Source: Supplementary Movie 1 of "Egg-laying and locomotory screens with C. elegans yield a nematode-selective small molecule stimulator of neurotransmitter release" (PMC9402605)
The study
The authors screen a library of small molecules for effects on motor behaviours of the nematode Caenorhabditis elegans, first egg-laying and then locomotion, looking for compounds that could be used against parasitic nematodes.

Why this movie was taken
It is the solvent control for the locomotion survey, filmed for comparison with companion movies of compound-treated worms. Wild-type C. elegans (strain N2) are on solid agar medium containing only 1% DMSO, the solvent used for the compounds, with no test compound. In the survey, young adult or late fourth-stage larval worms were placed on agar seeded with OP50 E. coli bacteria and viewed with a stereomicroscope. Transmitted-light view, one panel, no fluorescent marker; worms appear dark on a pale background. The printed label says the worms had been on the plate for 80 min when filmed. There is no running clock and the frame interval is not stated. Scale bar labelled 100 µM (presumably 100 µm).

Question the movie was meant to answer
How do wild-type worms move, and what body postures do they adopt, on solvent-only medium?

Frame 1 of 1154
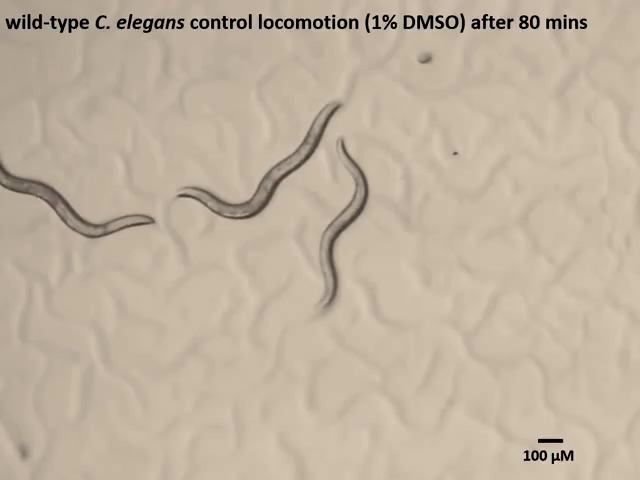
Each worm is a hydrostatic tube: pressurised fluid inside a flexible cuticle, bent by four quadrants of body-wall muscle, two dorsal and two ventral. From other work, cholinergic motor neurons contract muscle on one side while GABAergic neurons relax the opposite side. Stretch-sensitive feedback helps pass each bend along the body, so a wave running from head to tail pushes the animal forward against the agar. Command interneurons switch the wave's direction for reversals, and the worm lies on its side, so its dorsal-ventral bends are seen in the plane of the plate. A compound that disturbs this circuit or the muscle could flatten, exaggerate or stall the wave; this movie sets the solvent-only baseline.

After 80 min on DMSO, the three worms hold smooth, shallow S-shapes, with alternating bends along slender, extended bodies. None is tightly coiled, shortened or rigidly straight, which argues against gross paralysis or hypercontraction. The two fully visible worms measure roughly 0.75–0.85 mm by the scale bar, fitting late L4 or young adults. Wavy grooves cover the agar, probably tracks left by earlier crawling. One frame cannot show speed or direction, so whether the waves are travelling now remains to be seen.

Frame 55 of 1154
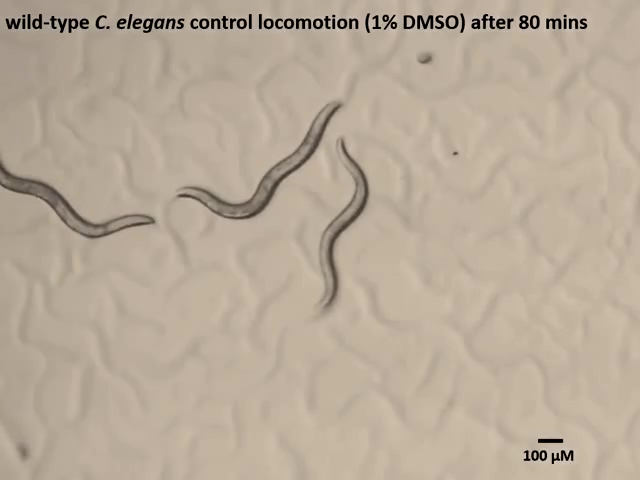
None of the three worms visibly moves over this interval: no bend travels along a body, no head sweeps and no animal shifts against the old grooves. Nothing here shows an active crawling wave yet.

This should not be read as paralysis by DMSO. Wild-type worms do pause, but in other work even slow or paused worms usually keep making small head and nose movements, driven by head and neck muscles partly independently of the body wave. Three separate animals all stopping completely, down to the nose and tail tips, would be an unlikely coincidence, so this stretch is probably a still image held at the start of the movie, although a brief real interval between frames or a shared pause cannot be excluded. The alternating bends remain informative as posture, but speed, wave direction and reversals must be judged from later frames.

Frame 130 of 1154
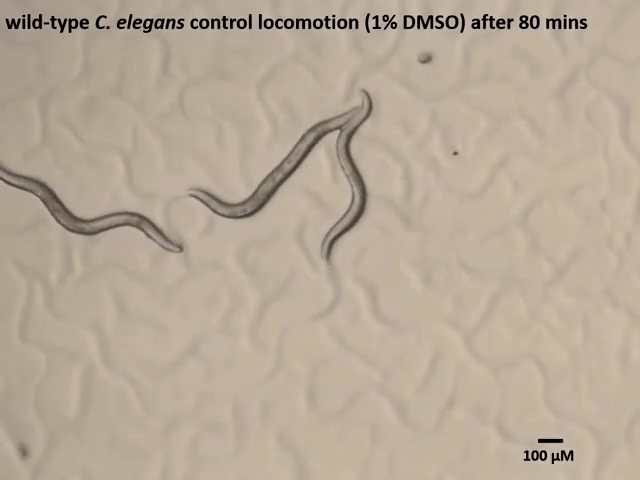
All three worms are now crawling forward, so the neuromuscular circuit is working in DMSO; the abrupt, shared start after frame 55 supports the earlier reading of a held still image. The rightmost worm shows the mechanics best. Its head advances roughly 200 µm while its main bend stays almost fixed on the agar and its tail slides through the curve, leaving a fresh groove that confirms the older grooves are crawling tracks. The wave is therefore passing backward along the body about as fast as the body moves forward, with little slip. The left worm's head bends to one side as it advances, starting a new bend.

The middle worm turns its head into its neighbour's head and stays pressed against it, advancing less and straightening its midbody. The neighbour keeps going. In other work, nose touch can trigger reversal through sensory neurons such as ASH; neither worm visibly reverses here, perhaps because the contact is gentle.

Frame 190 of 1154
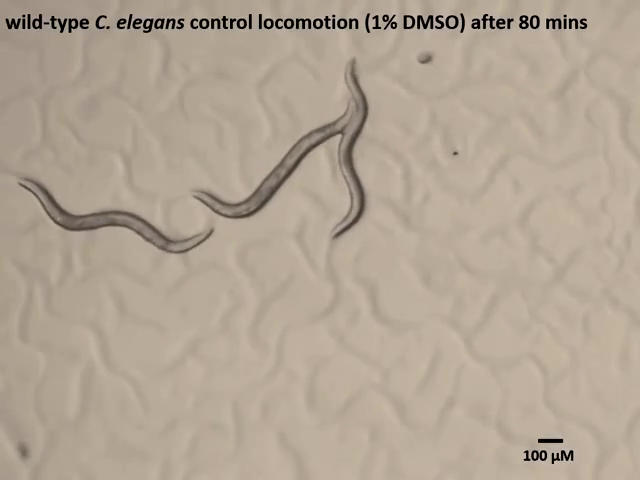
Two of the three worms keep crawling forward, each with the wave starting at the head and passing back. The left worm's head swings across to the opposite side, leaving a new bend in its neck while the older bends behind stay nearly fixed on the agar and its tail slides fully into view. The rightmost worm's head also straightens out of its curl and begins to curve the other way. This alternation fits head motor circuits setting the rhythm and stretch feedback passing it to the body. Both advance about 100–150 µm without reversing. Each picture is held for several frames, and fewer new pictures fall in the second half, so the smaller gain there does not show that crawling slows.

The middle worm barely progresses, moving its tail about 20–30 µm and holding its straightened midbody. Its head has turned to lie along its neighbour, which slides past. The contact is probably deflecting it, perhaps helped by the water film that holds worms together on agar. Because its neighbours keep crawling, this stall is more likely local than a solvent effect.

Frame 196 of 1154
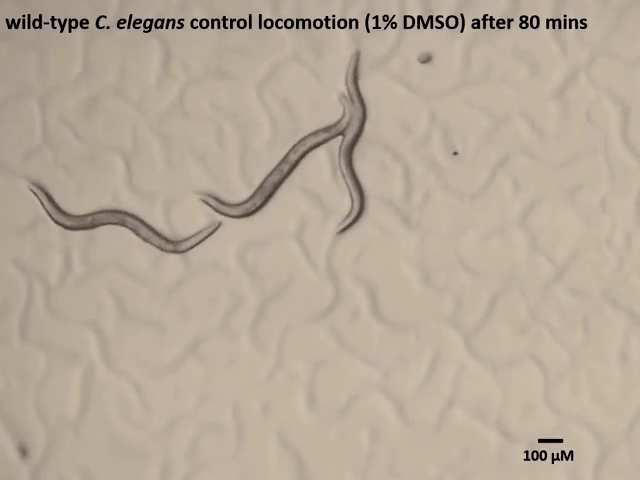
All three worms are crawling forward, and the middle one is no longer stalled. Its tail slides about 30 µm into the curve behind its midbody while that curve stays nearly fixed on the agar. Its nose now separates from the neighbour's side, so a head swing has probably helped break the contact. This supports a local obstruction rather than a solvent effect.

The outer worms' heads each advance about 40 µm, but in only two jumps that all three worms share, because each picture is held for several frames before the next appears. The gain per new picture is not much larger than over the preceding stretch, so this is continued crawling rather than a burst, and speed should not be read across a few frames. The left worm's nose tip briefly turns outward and then realigns as the neck straightens, while its body bends hold their place. That fits small foraging movements by head muscles superimposed on the body wave.

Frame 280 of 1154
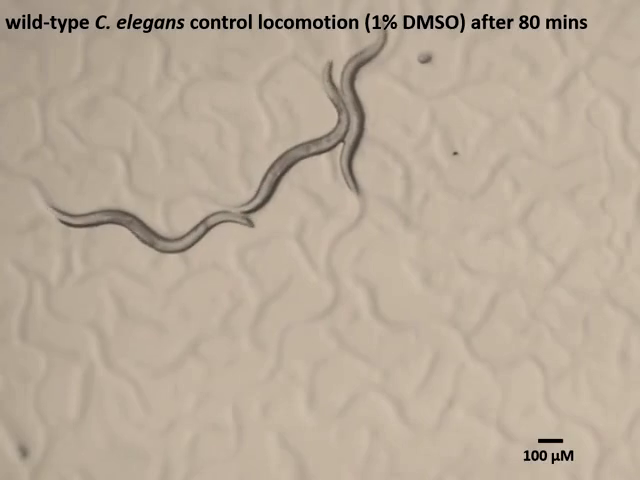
All three worms continue forward, and the middle worm regains its full body wave. Its head swings off its neighbour and extends up the near side, while its formerly straight midbody takes on alternating bends and its tail is drawn forward about 160–170 µm at a fairly steady pace. Escaping the obstruction restores the wave, supporting a local cause for the earlier stall. The rightmost worm starts a new head bend as its tail slides along the body's curves, exposing a matching groove.

The left worm's nose meets the middle worm's tail end and slides along it, and the left worm's own crawling nearly stops. From about frame 227 to 249 its tail gains under 10 µm while the middle worm's tail advances some 40–50 µm, so held pictures cannot explain it. It crawls on as its head tip curves away from the neighbour, with its rear bends nearly fixed, and it does not reverse. The neighbour's body may simply block the head, nose touch may slow the worm, or the timing may be chance; likewise the turn may be touch-guided or just the next head swing. The middle worm keeps going after the tail contact, although nothing shows that touch speeds it up.

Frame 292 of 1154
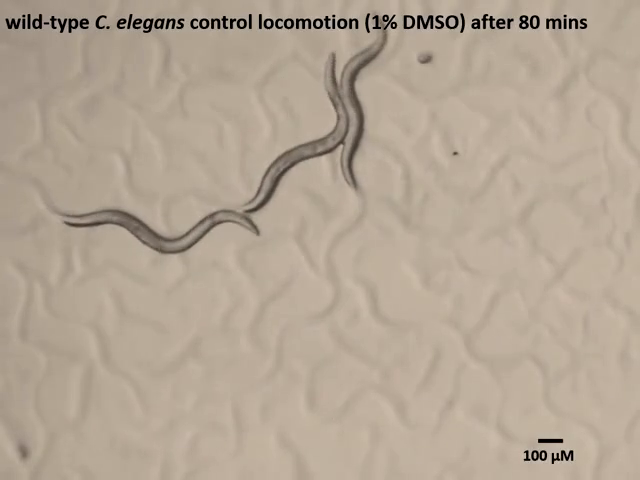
All three worms keep crawling forward in small steps, each pushing its head out while the bends behind hold their place on the agar. In the left worm, muscle on one side of the neck is probably still shortening: the head advances about 35 µm and curls further away from the middle worm's tail, deepening the new bend, while the midbody trough stays put and the tail slides forward by a similar or slightly larger distance. The middle worm's neck does the reverse, straightening as its nose extends about 30 µm, as expected when a head swing passes its peak and contraction begins to shift to the other side.

The middle worm also lies flank to flank with the rightmost worm, whose tail slides forward about 20 µm. Neither stalls or reverses, so side-by-side contact seems to hinder crawling less than the earlier head-on press, probably because the two bodies can slide past each other along the water film.

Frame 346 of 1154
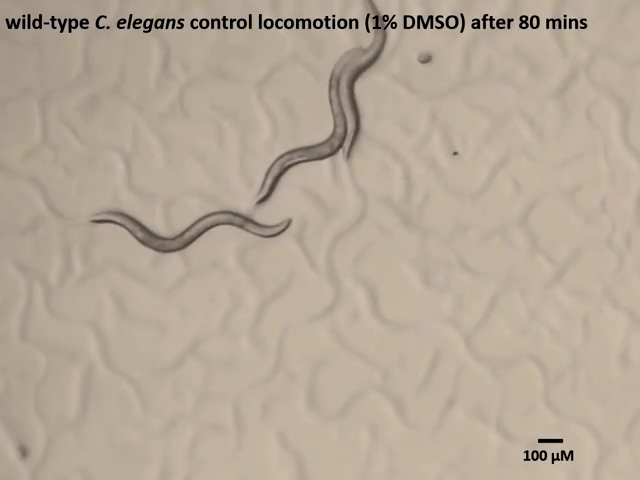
The left worm completes half a head-swing cycle, starting the next bend of its forward wave. Its neck first straightens out of the old curl, then the nose hooks to the opposite side and the hook deepens. Contraction has presumably switched to the other side of the neck, with the opposing muscle relaxing. Meanwhile the crest and trough behind stay nearly fixed on the agar as the tail slides forward about 130 µm, so the body still follows its head's path with little slip. Its nose is now clear of the middle worm's tail, and it has not reversed.

The middle worm's head swings back onto its neighbour and both bodies run side by side in matching curves. Its tail advances only about 55 µm, against roughly 115–125 µm for the neighbour's. This weakens my suggestion that flank contact hinders crawling little: contact may be slowing it, by getting in the way of its head swings or through touch, although normal variation between worms is also possible. Water-film drag is a less likely brake, since a neighbour sliding the same way, faster, should pull it forward.

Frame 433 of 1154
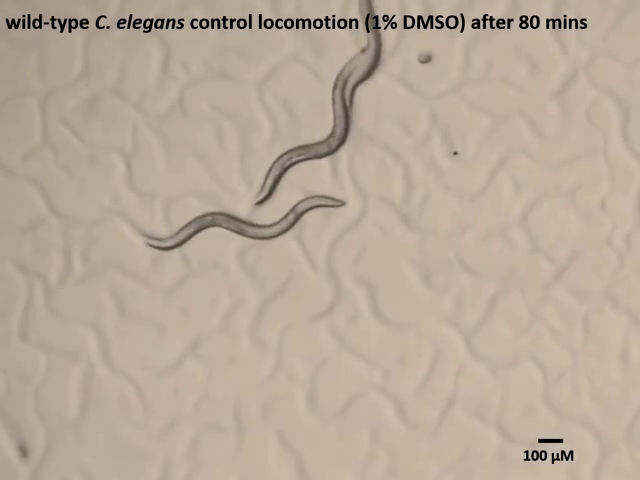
The left worm completes the other half of its head swing and adds a new bend to its forward wave. Its hooked neck extends, then the nose turns over the opposite way, presumably as contraction passes to the other side of the neck. Head and tail each advance about 200–220 µm, while the bends behind drift back only about 20–35 µm, so most of the wave becomes thrust with a little slip. The nose reverses its curve clear of the middle worm's tail, so no visible contact is needed; this favours an ordinary head rhythm over touch-guided steering for the earlier turn.

The middle worm stalls again, and from about frame 405 its tail even slips back some 15 µm while its rear bends stay in place and the rightmost worm's tail slides roughly 200 µm along its flank. Because the other two advance steadily, uneven playback cannot explain this. Nor can drag from the neighbour: a body sliding forward beside it would pull it forward, not back. The neighbour may be blocking its head, touch may be slowing it, or this may be a spontaneous pause with a slight backing movement too small to call a reversal. Its head lies too close to its neighbour to tell.

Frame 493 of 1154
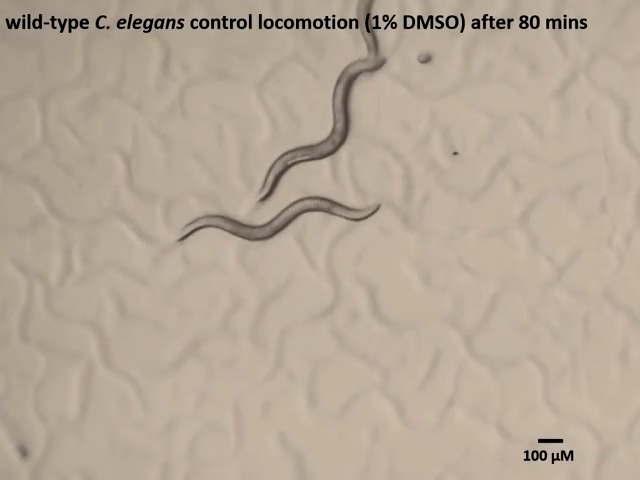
The left worm completes another half head swing, and its forward wave continues. Its nose dips to one side, its neck straightens, and its nose then curls the opposite way in clear agar with no worm in contact, strengthening the case for a self-generated head rhythm. Head and tail each advance about 120–150 µm while the bends behind drift back only about 10–30 µm, so slip stays small.

The middle worm's stall lasts most of the interval, even as the rightmost worm's tail slides roughly 200 µm along it. As that tail reaches its head and draws clear of its flank, its nose becomes visible, bent across the neighbour's tail. Only in the last ten frames does its own tail creep forward, about 20 µm. Release from flank contact just as movement resumes supports contact as the brake, through a blocked head or through touch, but one coincidence in timing cannot rule out the end of a spontaneous pause. The head bend shows that its neck muscles are working.

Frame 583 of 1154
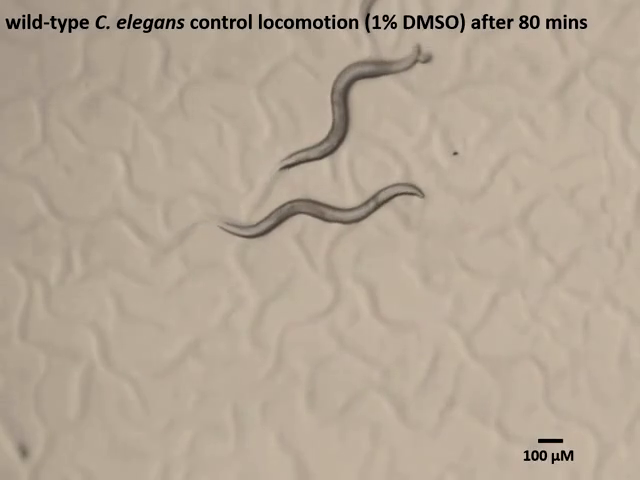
The middle worm resumes sustained crawling once its neighbour's tail slides off its head, which strengthens the case that contact was the brake, although a pause ending by chance remains possible. Its tail creeps forward at first, then follows the body's curve about 150 µm in all, while the main bends stay nearly fixed on the agar. Its nose swings first to one side, then back and over to the other, so the head rhythm feeds new bends into the wave again. Its nose touches a small oval particle about the size of an egg and then curls alongside it without reversing; that could be touch-guided steering or simply the next head swing.

The left worm's nose curls up, extends, then hooks the opposite way in open agar. Head and tail each advance about 175–185 µm while older bends drift back about 35–50 µm: modest slip, with most of the wave still becoming thrust. The rightmost worm crawls almost entirely out of view.

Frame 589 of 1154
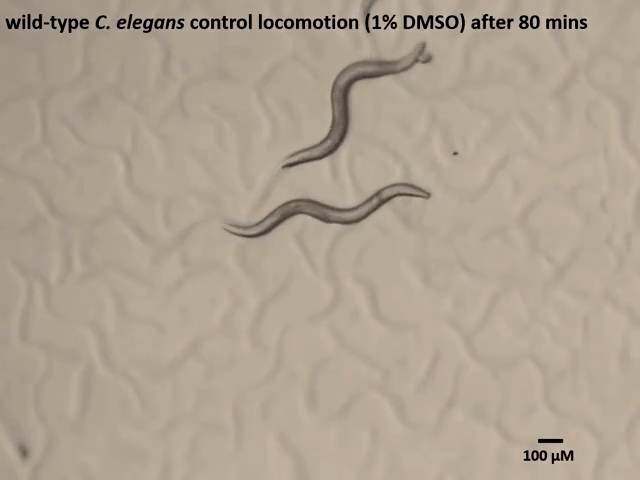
Both fully visible worms take one small forward step, pushing their heads out while their bends hold against the agar. The left worm's nose moves forward about 25 µm as its hook opens and the head tip straightens, consistent with contraction on the hooked side easing off as the next half head swing begins. Its tail follows by a similar distance while the crest and trough behind stay put, so almost no slip is visible over this short step.

The middle worm's tail advances about 15 µm along its curve, and its nose extends upward past the small particle. It neither backs away nor stops there, so this contact still triggers no visible reversal; whether touch is steering the head remains unclear.

Both worms are still at first and then shift together between two adjacent frames. That is better explained by held or repeated frames than by synchronised pausing, and it strengthens the earlier suspicion of uneven playback.

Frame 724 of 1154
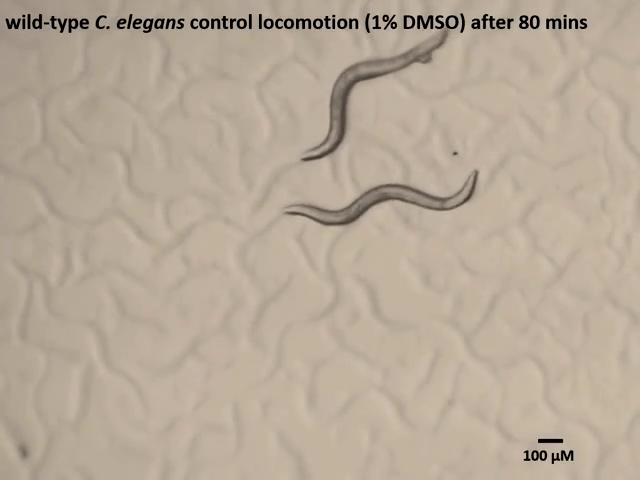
The left worm sustains its forward wave while the middle worm stops crawling but keeps swinging its head. The left worm's nose dips to one side, then its tip hooks the opposite way, briefly straightens as the head extends, and hooks again more sharply. The brief straightening is probably a small foraging movement by head muscles on top of the slower half-swing that builds the next bend. Its head gains about 210 µm and its tail about 250 µm, while the older bends drift back only about 30–55 µm, again showing modest slip.

The middle worm's tail creeps about 75–85 µm along its curve early on, then stays put from about frame 645. Meanwhile its nose, past the particle, bends clearly to one side around frames 679–703, then swings back and up by 723. Head muscles are therefore working without body thrust, as in a worm exploring while it pauses, which argues against paralysis. The left worm's steady progress excludes a held image. With no neighbour visibly touching it, this weakens my earlier contact explanation: that worm may simply be prone to pausing, perhaps while exploring the particle. Its nose reaches the printed label, so contact there cannot be excluded. Neither worm visibly reverses.

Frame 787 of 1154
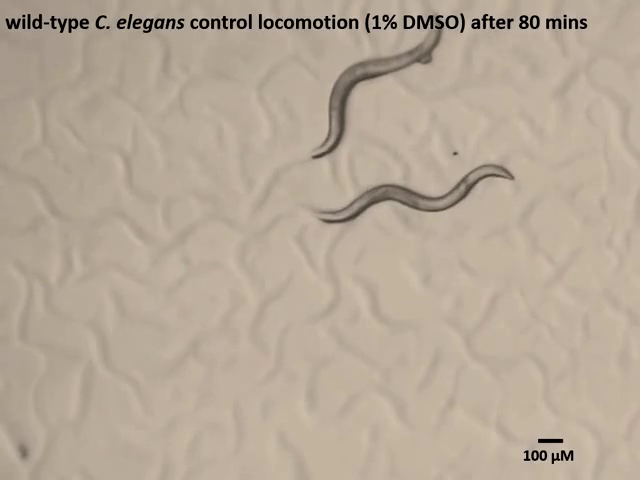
The left worm completes another half head swing and keeps its forward wave going. Its upward hook opens, the nose tip bends over toward the other side as the head extends, and the whole neck then arches into a new bend, presumably as contraction passes between opposing neck muscles. The head gains about 150 µm and the tail roughly 110–125 µm. The midbody crest stays nearly fixed and the bend behind the head shifts back only about 20–50 µm, so slip remains modest.

The middle worm's pause was partial and is easing. Its tail creeps about 20 µm, then advances a similar distance in the last ten frames, while its front end bends more steeply past the small particle. The particle barely moves as the body slides by, so it probably rests on the agar. Resuming without backing up fits slow forward exploration or a pause ending by chance. The printed label hides the nose, so head swings and contact there cannot be judged.

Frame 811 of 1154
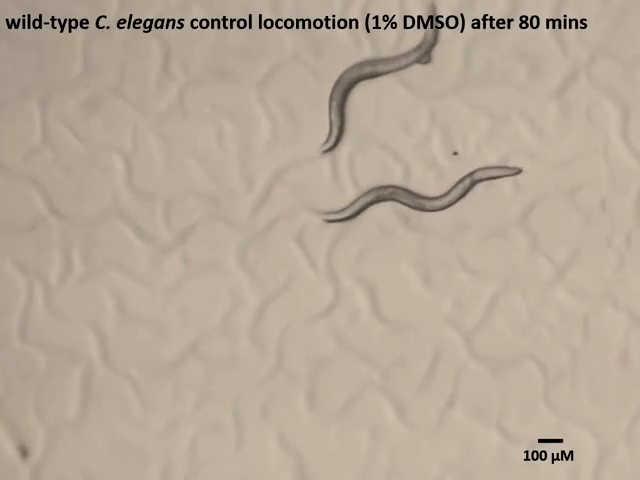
The middle worm has resumed forward crawling at about the pace of its neighbour. Its tail slides about 40 µm along the curve and its hooked tail tip begins to straighten, while the large bend ahead holds its place. The nose emerges beyond the printed label with the front end bent steeply upward, so the head is still advancing. It gets going again without visibly backing up or touching another worm, which favours a spontaneous slow spell over lasting drag or a solvent effect. The small particle stays put as the body slides past, again suggesting it rests on the agar.

The left worm starts its next half head swing. Its downturned nose first lifts, then the neck straightens and the nose tip tilts slightly the other way, presumably as contraction on the hooked side eases. Head and tail each gain roughly 25–40 µm, while crest and trough barely shift, so slip is minimal. Both worms advance in the same small steps, again pointing to uneven playback.

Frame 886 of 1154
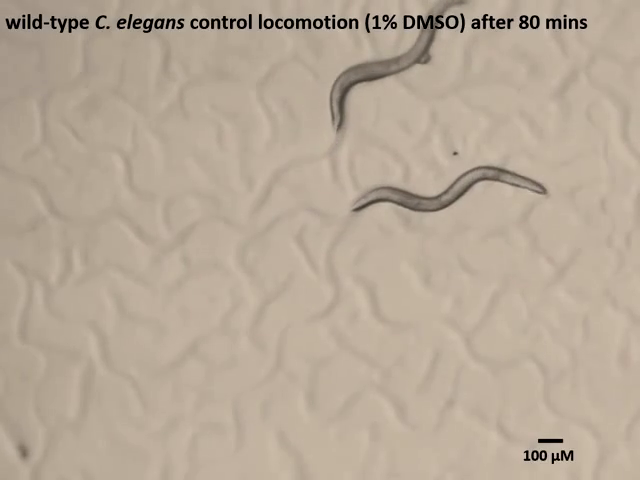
The left worm builds the next bend of its forward wave from the head end. Its nose first hooks over while the tail scarcely moves, presumably because neck muscle on one side shortens before the rest of the body is drawn on. As the worm advances, that hook becomes a broad crest in the neck. The nose tip briefly turns the other way, then straightens again: probably a small foraging movement rather than the next half swing. Head and tail each gain roughly 110–130 µm, while the older crest and trough drift back about 15 µm or less, so slip is very small.

The middle worm's recovery lasts. Its tail follows the body's curve about 100 µm, leaving a groove, and its large bend holds its place. Its front end emerges past the label and now curves over, so new bends are still forming there. The lack of any visible reversal again supports a transient slow spell rather than lasting impairment by DMSO.

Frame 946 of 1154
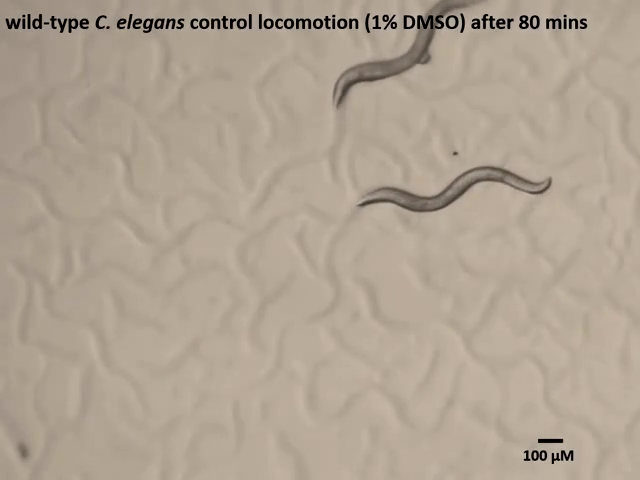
The left worm mostly swings its head while the rest of its body nearly pauses. Its nose tip first bends further into the existing curve, then the neck straightens and the nose hooks sharply the other way, presumably as contraction passes to the opposing muscles. This looks like the true next half swing, unlike the brief tip flick before it. Its tail scarcely moves until the last 20 frames or so, then advances about 30 µm, with the older crest and trough nearly fixed. Head muscles can therefore keep working with little body thrust, as expected if their control is partly independent of the body wave.

The middle worm now outpaces it: its tail follows its curve about 90 µm, past a particle that stays put. Uneven playback cannot explain this difference, so the left worm probably slowed by itself. Such slow spells now appear in both worms and are brief, with no visible reversal, fitting normal variation better than lasting impairment by DMSO.

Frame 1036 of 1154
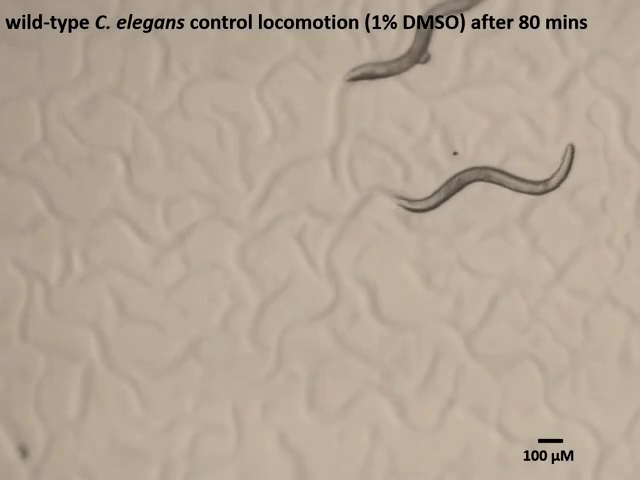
The left worm recovers from its near-pause and builds a new neck bend into its forward wave. Its hooked nose first opens and extends, then the whole head arches again toward the same side, so the small hook grows into a broad, deep bend. Probably neck muscle on that side keeps contracting while the nose tip makes a brief foraging movement. Head and tail each gain about 150–170 µm. The tail slides out through its rearmost curve, leaving a groove, while the older crest and trough drift back only about 30–45 µm: modest slip.

The middle worm does the opposite. Its tail follows its curve roughly 120 µm, mostly in the first half, then almost stops over the last 30 frames while the left worm continues, so uneven playback cannot explain it. Its head is out of view, so contact there cannot be excluded. Each worm slowing at different times, without visible reversal, again favours brief individual slow spells over progressive impairment by DMSO.

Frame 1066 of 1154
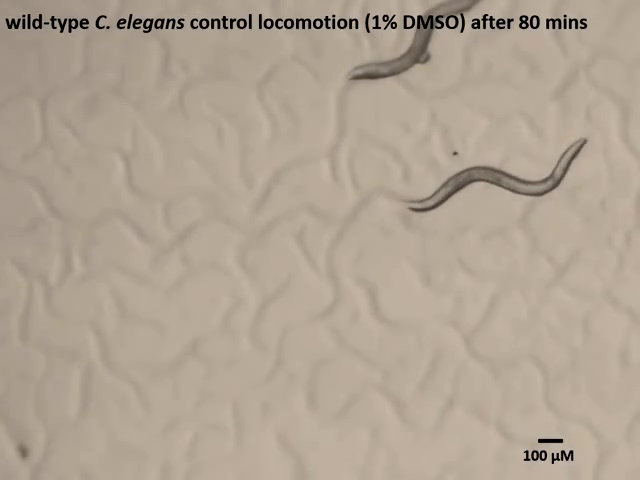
The left worm begins its next half head swing while crawling slowly forward. The deep neck bend formed earlier opens first, with most of the change in the opening third of the interval, and the nose tip then tilts slightly the other way. Contraction on the bent side is presumably easing as the opposing muscles take over. The nose extends about 60 µm, but the tail advances only about 40 µm, so part of the nose's gain is probably neck straightening rather than crawling. The midbody crest holds its place and the trough drifts back only about 15 µm, so slip stays small.

The middle worm remains almost paused: its tail creeps no more than about 10 µm and its visible bend keeps its shape beside the stationary particle. The left worm's movement rules out a held image. Because the paused worm's head is out of view, continued foraging or contact there cannot be judged. It does not visibly reverse.

